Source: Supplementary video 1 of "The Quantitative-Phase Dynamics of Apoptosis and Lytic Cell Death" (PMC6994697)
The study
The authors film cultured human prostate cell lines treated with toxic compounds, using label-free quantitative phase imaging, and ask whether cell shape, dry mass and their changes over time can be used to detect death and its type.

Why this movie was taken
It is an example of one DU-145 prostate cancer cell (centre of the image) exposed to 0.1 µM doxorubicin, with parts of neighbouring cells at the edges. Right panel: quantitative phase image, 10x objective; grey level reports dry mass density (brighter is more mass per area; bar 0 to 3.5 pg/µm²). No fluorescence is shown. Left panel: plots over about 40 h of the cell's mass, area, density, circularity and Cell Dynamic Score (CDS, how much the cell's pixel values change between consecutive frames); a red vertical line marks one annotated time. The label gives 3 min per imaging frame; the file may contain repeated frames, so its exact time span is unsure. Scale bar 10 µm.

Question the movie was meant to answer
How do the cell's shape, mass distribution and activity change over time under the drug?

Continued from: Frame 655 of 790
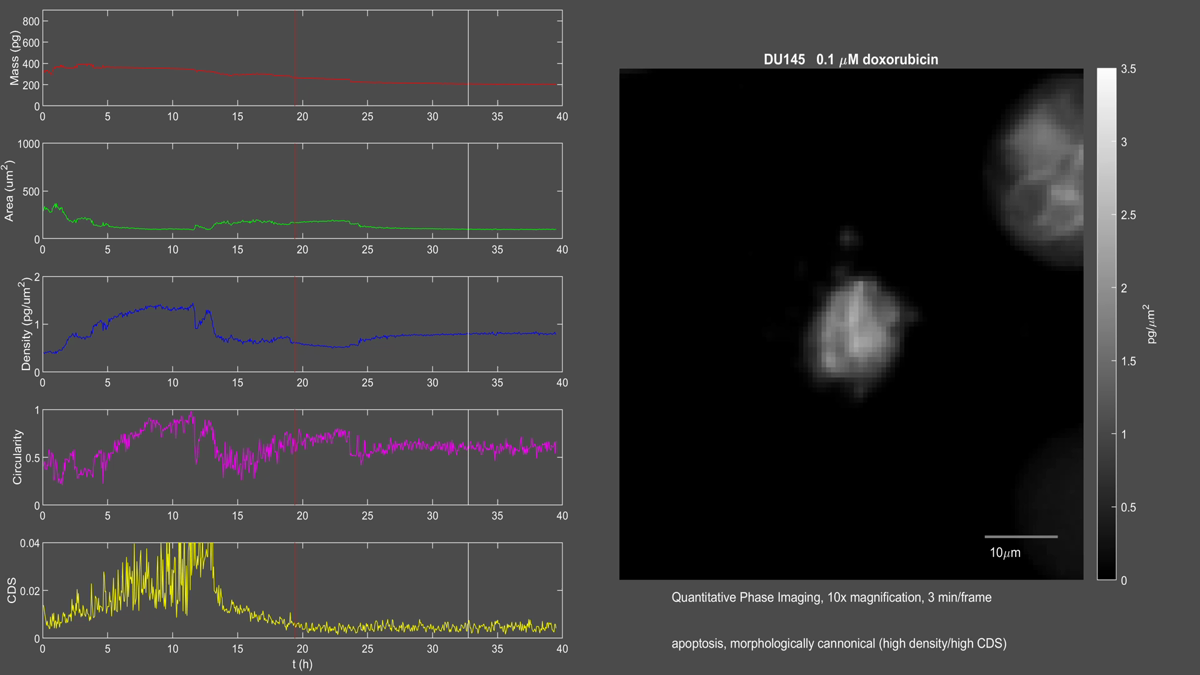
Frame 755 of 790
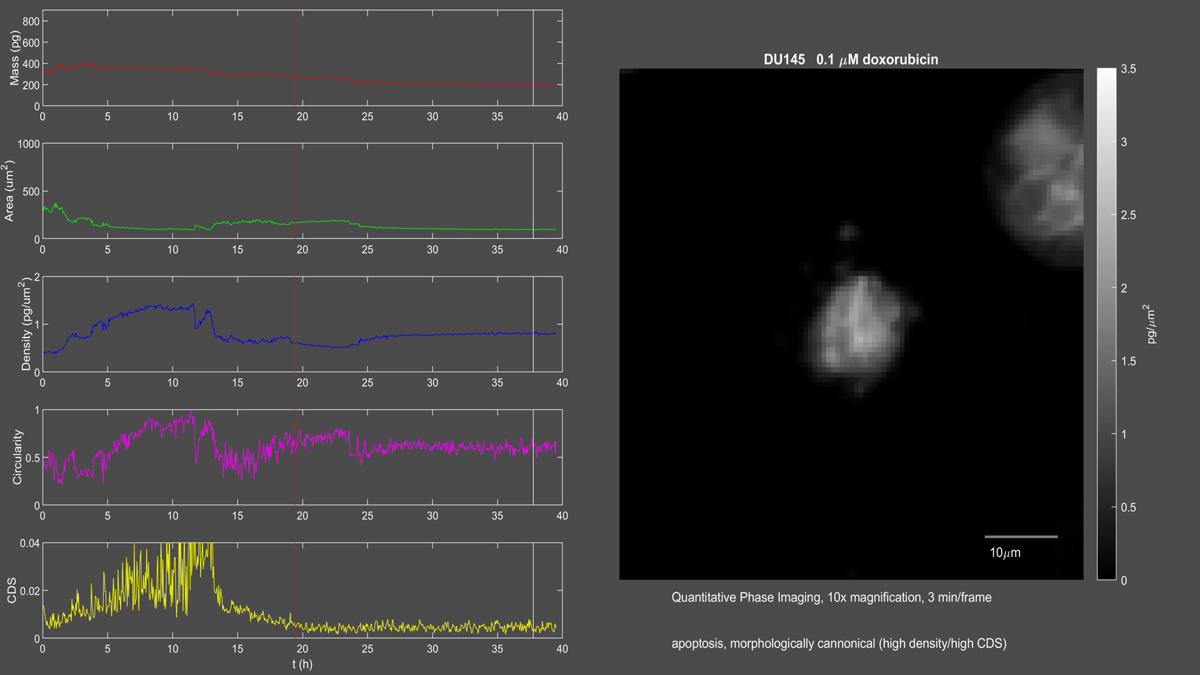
The second neighbour's dilute dome disappears over these five hours, much as the central cell's balloons did. It draws back by about 3 µm within the first hour, from about 33 h, then shrinks more slowly and dims from about 0.22 to 0.12 pg/µm². It is a faint sliver by 35–36 h and undetectable by about 37 h. Having stayed smooth without ruffles, it was probably a water-filled membrane that lost its contents or collapsed after rupture. Because the rest of the cell is hidden, drift out of view would look similar, but the steady core and large neighbour rule out a shift of the view.

The large neighbour keeps its round outline, and its dense band, patch and pale pocket hold the same arrangement while its rim and contents dim slightly. Contents this fixed for hours suggest that little active transport or mixing remains, so the cell may be dead. The persistent pocket still fits a vacuole or a gap between insoluble structures, and no rupture is visible.

The dead DU-145 core keeps its ridges and attached bodies, with mass near 200 pg, area and density flat and CDS at its floor. Hours of stability support a poorly soluble residue.

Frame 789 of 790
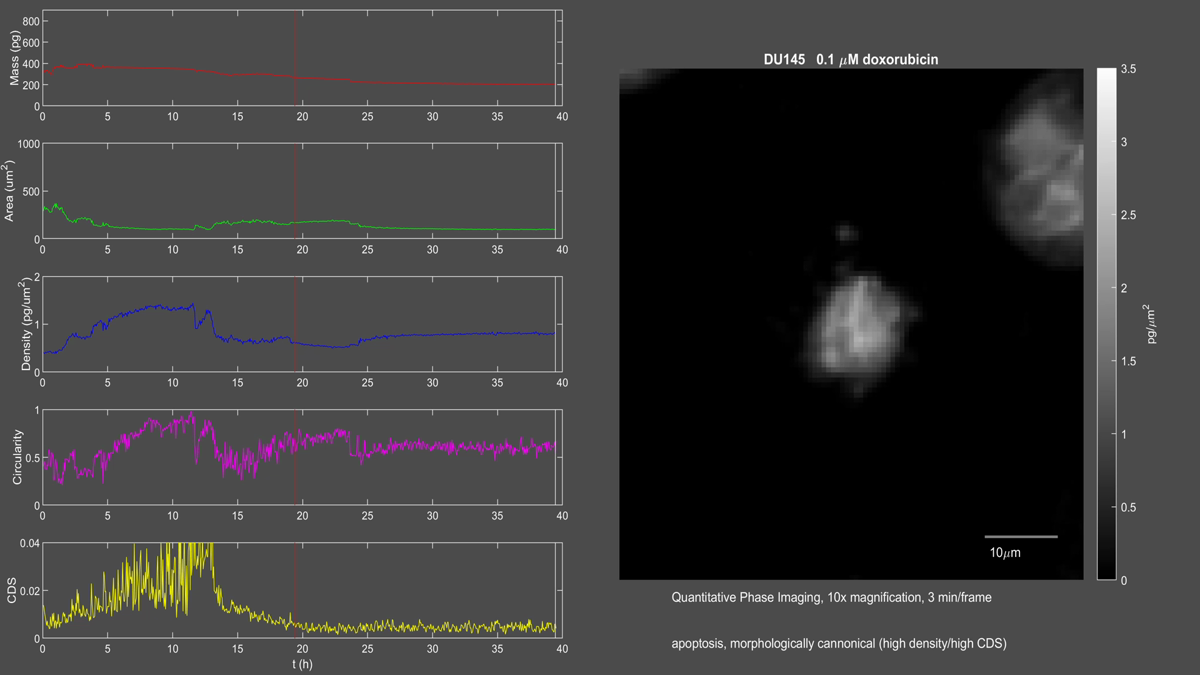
The dead DU-145 cell ends the record as the same inert residue, while another cell, or a part of one, moves its smooth margin into the upper corner of the field, on the side away from the large neighbour. A cell edge had shown briefly at this corner at about 20–24 h, so it may be the same cell returning. It becomes clear by about 38.6 h and reaches about 3.5 µm into view and 8 µm along the edge by 39.4 h. The core stays put, so this is not a shift of the view. Its mass density rises to about 1.2 pg/µm² as more enters, so this is a thick, rounded cell rather than a nearly empty balloon or a thin lamella. Drift, crawling or swelling could bring it in; too little is visible to choose.

The core keeps its ridges and attached bodies, with mass near 200 pg and CDS at its floor. The large neighbour keeps its internal pattern without visible rupture, so its fate remains unresolved.

Across the record, the central cell rounded with little mass loss, blebbed and fragmented as CDS peaked, then ballooned. It lost mass in modest steps at fragmentation, at membrane rupture and when its balloon emptied. This fits apoptosis followed by secondary necrosis, although the movie alone does not prove that doxorubicin caused it.

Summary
DU-145 cells stay spread by balancing actomyosin tension against adhesion. Here that balance was lost, and later membrane integrity too. The central cell began flat and retracted its processes, becoming a compact ball by about 6.7 h; plotted density rose from about 0.4 to a plateau near 1.4 pg/µm² while mass stayed near 350 pg after early rises that growth cannot explain. It stayed round until about 11.6 h, then blebbed on several sides, drew most lobes back by about 12.7 h, and broke into a dense core and small bodies by about 13.3 h, probably by caspase-driven cortical contraction, though no label tests this. CDS then collapsed. The core swelled slightly and dimmed from about 16.5 h, and dilute balloons appeared at about 19 h, just before the authors' membrane-rupture mark at about 19.4 h. The upper balloon kept growing until it abruptly emptied at about 23.6 h. This fits water entry and membrane failure (secondary necrosis). Mass fell to about 200 pg, with clear losses at fragmentation, rupture and balloon emptying. The core then stayed inert to 39.4 h. The large neighbour rounded and from about 15 h slowly widened and diluted, without visible fragmentation or rupture. A second neighbour threw out a dilute dome at about 30.2 h, which was gone by about 37 h.

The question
The movie answers this clearly for one cell's shape, mass and activity, but only partly for the drug's role. Area fell and density and circularity rose as the cell rounded (frames 1–133). CDS climbed during this phase, before visible lobes, and peaked through rounding and fragmentation (frames 133–333). At blebbing, density and circularity dropped, recovered for about half an hour as the lobes were drawn back, then fell again with fragmentation, while area rose. Ballooning came with low CDS, falling density and partly recovered circularity (frame 433); then the traces flattened (frames 501–789). Outline changes contribute to these values, and plotted area is only about half the footprint given by the scale bar, so the traces are safer as trends than as absolute sizes. With no untreated control, death marker or DNA label, neither doxorubicin as cause nor caspase-dependent apoptosis is proven.

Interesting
1. The cell stayed compact for about five hours before lobing, while CDS spiked. This could be prolonged pre-apoptotic contraction, mitotic arrest ending in death, or a loosely held cell wobbling. Confidence is high in the delay, low in its cause. Film H2B and a caspase-3 reporter, with ROCK or caspase inhibitors.

2. Ballooning began about six hours after CDS collapsed, and only about 20 pg left the measured cell around the rupture mark; nearly 60% of the dry mass remained in the final residue. The balloon emptied about four hours later in one step, so different parts of the membrane may fail at different times. Membrane failure may release only soluble material, leaving cross-linked protein and chromatin. Confidence is moderate. Film a membrane-impermeant DNA dye and cytosolic GFP, add osmotic protectants, and inhibit transglutaminase.

3. The large neighbour widened from about 21 to 27–28 µm between about 14.7 and 28 h as its density roughly halved, without fragmenting. Spreading constant mass over more area explains most of this, so swelling or flattening fits, with modest leakage possible. It resembles the authors' companion example of lytic death under the same drug, a cell that rounds, swells and pales with low CDS, so one dose may give two routes of death. Confidence is low because the field edge cuts the cell. Use a wider field, 3D imaging and viability dyes, with untreated controls.

